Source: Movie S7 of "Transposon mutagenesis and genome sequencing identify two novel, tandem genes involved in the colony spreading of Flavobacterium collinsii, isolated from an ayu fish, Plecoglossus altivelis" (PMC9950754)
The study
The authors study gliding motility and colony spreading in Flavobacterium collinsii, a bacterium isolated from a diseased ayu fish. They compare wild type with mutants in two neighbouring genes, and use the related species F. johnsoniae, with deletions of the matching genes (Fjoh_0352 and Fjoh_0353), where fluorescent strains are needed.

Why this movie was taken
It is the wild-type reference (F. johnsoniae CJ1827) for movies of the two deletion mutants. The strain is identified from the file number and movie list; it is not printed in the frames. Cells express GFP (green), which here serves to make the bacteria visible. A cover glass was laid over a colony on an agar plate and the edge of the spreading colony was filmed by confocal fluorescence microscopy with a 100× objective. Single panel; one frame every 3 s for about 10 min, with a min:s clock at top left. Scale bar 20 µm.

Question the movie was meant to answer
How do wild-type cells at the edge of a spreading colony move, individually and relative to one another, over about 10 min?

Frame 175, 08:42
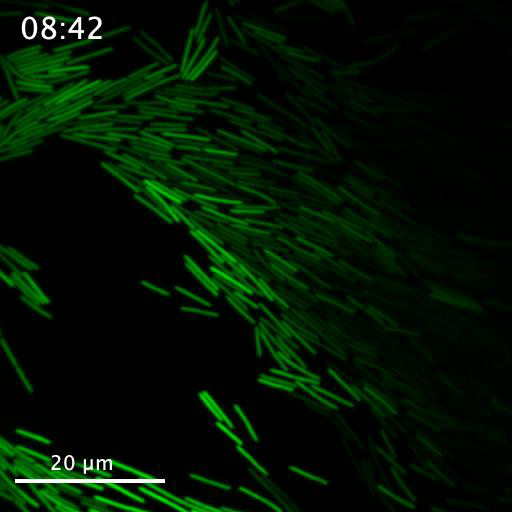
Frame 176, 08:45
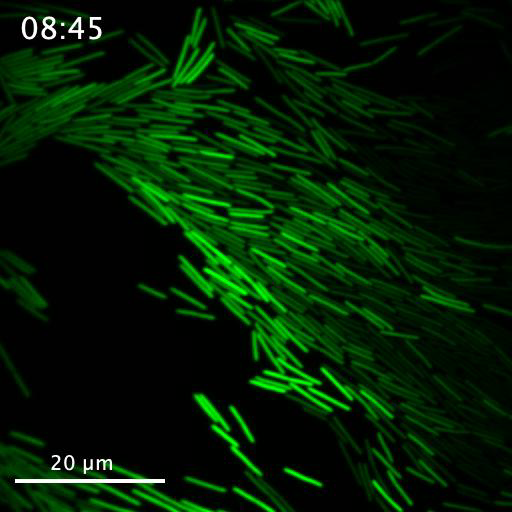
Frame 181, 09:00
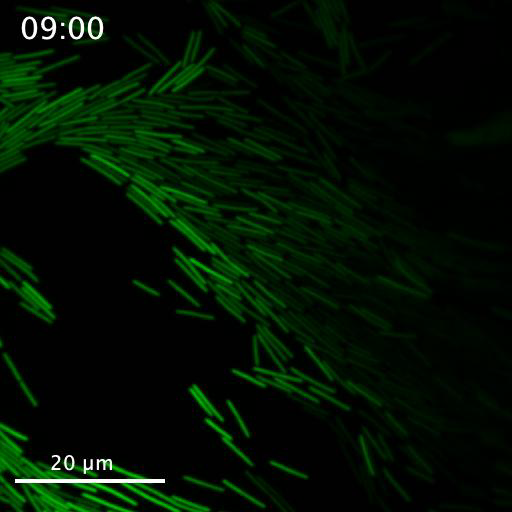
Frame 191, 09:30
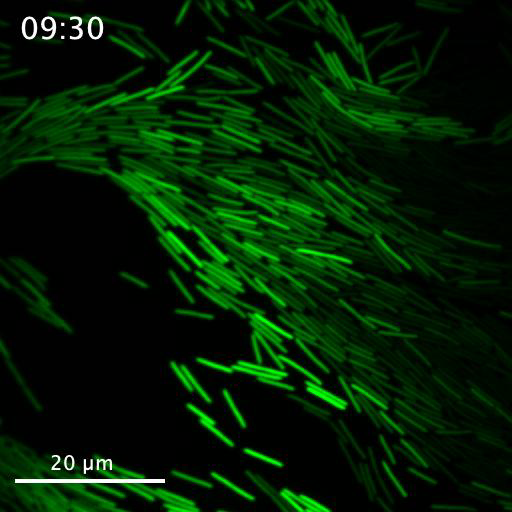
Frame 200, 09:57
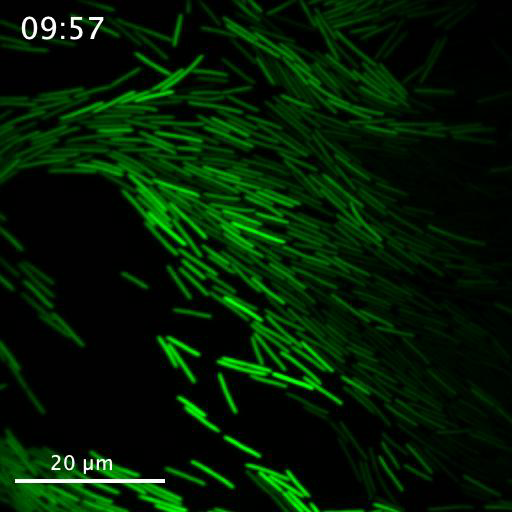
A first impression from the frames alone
The fastest raft comes from deep in the colony and seems to glide at a different height from the cells it crosses. Seen: a blurred band at 09:00-09:21 becomes a resolved curved raft by 09:30. By the notes' measurements it moves 0.5-0.7 µm/s, overlies dimmer rods and bends around cells already there, while edge cells move 0.4 µm/s or less. Inference: cells riding on other cells, or on the cover glass, may meet less resistance than cells on agar, so spreading could be fed by a fast second layer. Sliding of a loosely attached sheet in a liquid film is an alternative.

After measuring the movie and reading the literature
A file of bacteria glides fast through slower neighbours
Late in one movie a single narrow band of bacteria comes in from inside the colony and moves lengthwise at about half a micrometre per second past cells that barely move; it may lie at a slightly different height, but that is not proven and nothing shows that height causes the speed.

The decisive tests cannot be run here: there is no z-stack, no recording without the cover glass and no passive tracer. Everything below concerns one band in one wild-type field.

At the edge of a Flavobacterium johnsoniae colony most cells creep. Late in this movie a narrow curved band of rods enters from the colony interior by frames 176-178 and its tip travels about 130 pixels leftward by frame 189. Across all 116 matched windows in its area the median speed is 0.43 µm/s, against 0.05 in 498 other interior windows and 0.06 in 1536 edge windows of the same frames. The 0.55 µm/s of a check comes from 87 windows already selected for speed. In these, displacement lies within about 12 degrees of the rod axis in 90%. The sideways translation that would refute gliding is not seen, although a flow that aligns rods is not excluded.

Whether it is the fastest is unsettled. In one automated sample the top three tracks, of six above 0.35 µm/s, belong to it. By hand, an earlier short file moves at 0.64-0.88 µm/s, similar to the band's quickest steps. One lone mutant cell in Movie S9 reached about 0.66 µm/s in open space, and single-cell maxima near 2 µm/s are quoted elsewhere. The speed needs no special explanation.

The height claim is only slightly favoured, about 55%. In its favour, single frames show one end sharp and the other blurred, and dim oblique rods lose their upper ends under the band while their lower parts drift slowly. Against it, those same rods then shift 2-3 pixels away from the band, as gentle pushing would give. No rod was recovered beneath the path, though that test's control also failed. Part of the blur comes from per-frame brightness scaling and compression.

That height makes the band fast is untested. Brightness, a crude proxy for plane, hardly predicts speed, and crowding or inactivity of the neighbours would explain the contrast as well.

No comparable raft appears in the sampled mutant frames, as the paper says: wild type moves as populations out of crowded areas, mutants as individuals. Figure 4 and the supplement text add nothing on layers. The nearest live precedent is F. columnare microrhizoids, narrow files with motile and non-motile cells. What remains new is one measured speed contrast and an unproven hint of cell-over-cell traffic.

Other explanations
1. Sliding of a loose sheet or narrow film flow under the cover glass. For: coherence of the band and the cover glass laid on the colony. Against: under 12 degrees off axis in 90% of 87 windows, curved path, nearly still neighbours. No tracer. About 15%.
2. Same layer, threading a gap and nudging rods aside, blur being tilt, focus drift, autoscaling and compression. For: 2-3 px downward shift of rods below the path, blocky low-gain frames, static rods at far right also blurred. Against: upper ends of oblique rods seem covered. About 40%, to be set against the 55% for height.
3. Speed contrast set by crowding or inactivity of neighbours, not height. For: most cells are slow all movie; 1 lone cell in open space in S9 is as fast. Compatible with either height reading; about 50% as main cause. Untested.
4. Tracking error or stage drift. Against: stationary neighbours and visible tip progress. Under 3%.

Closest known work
Nearest: PMC5879114 (opened), live F. columnare: microrhizoids a few cells wide, with motile and non-motile cells, gliding along neighbours and used as routes. Same: narrow cooperative files among still cells. Differs: monolayer under agar, other species, no speed contrast given.
PMC9950754 (source; passages opened): same movie, fast clusters leaving crowded areas; no layer or per-band speed.
PMC7918930 (opened): F. johnsoniae clusters lead and others follow; sections show strings of cells protruding upward and fibre-free channels. No live cell-over-cell speed.
PMC8269157 (passages opened): head-to-tail and side-to-side contacts at colony edges, fixed samples.
PMC12376047 (passages opened): nonmotile bacteria carried on top of gliding Cellulophaga; two species, upper one passive.
PMC8481357 (passages opened): quotes a single-cell maximum near 2 µm/s, so this speed is not exceptional.
Left as new: the measured eightfold speed contrast of 1 file, and an unproven hint that it passes over other cells.

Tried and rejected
Fastest in the movie: not settled; automated samples favour the band, hand tracking gives a tie with an earlier file.
Speed of 0.55 µm/s as a plain median: withdrawn as headline, because those windows were selected above 0.3 µm/s; unselected median 0.43.
'Not pushed aside': withdrawn, since rods below the path shift 2-3 px away. Rods above the path gave unstable matches (shifts of 7-14 px in different directions, r 0.40-0.62).
Blur as direct proof of height: confounded; the spectral sharpness measure depended on brightness.
Before/after persistence on the path: no signal, but its own control failed too.
Brightness as proxy for a fast upper layer: weak.
Pre-band fast windows (62, of which 61 within 15 degrees of the axis) may include slips along rods, as may steps of 1 µm/s or more.
A check failed on a missing module and was rerun as a check.

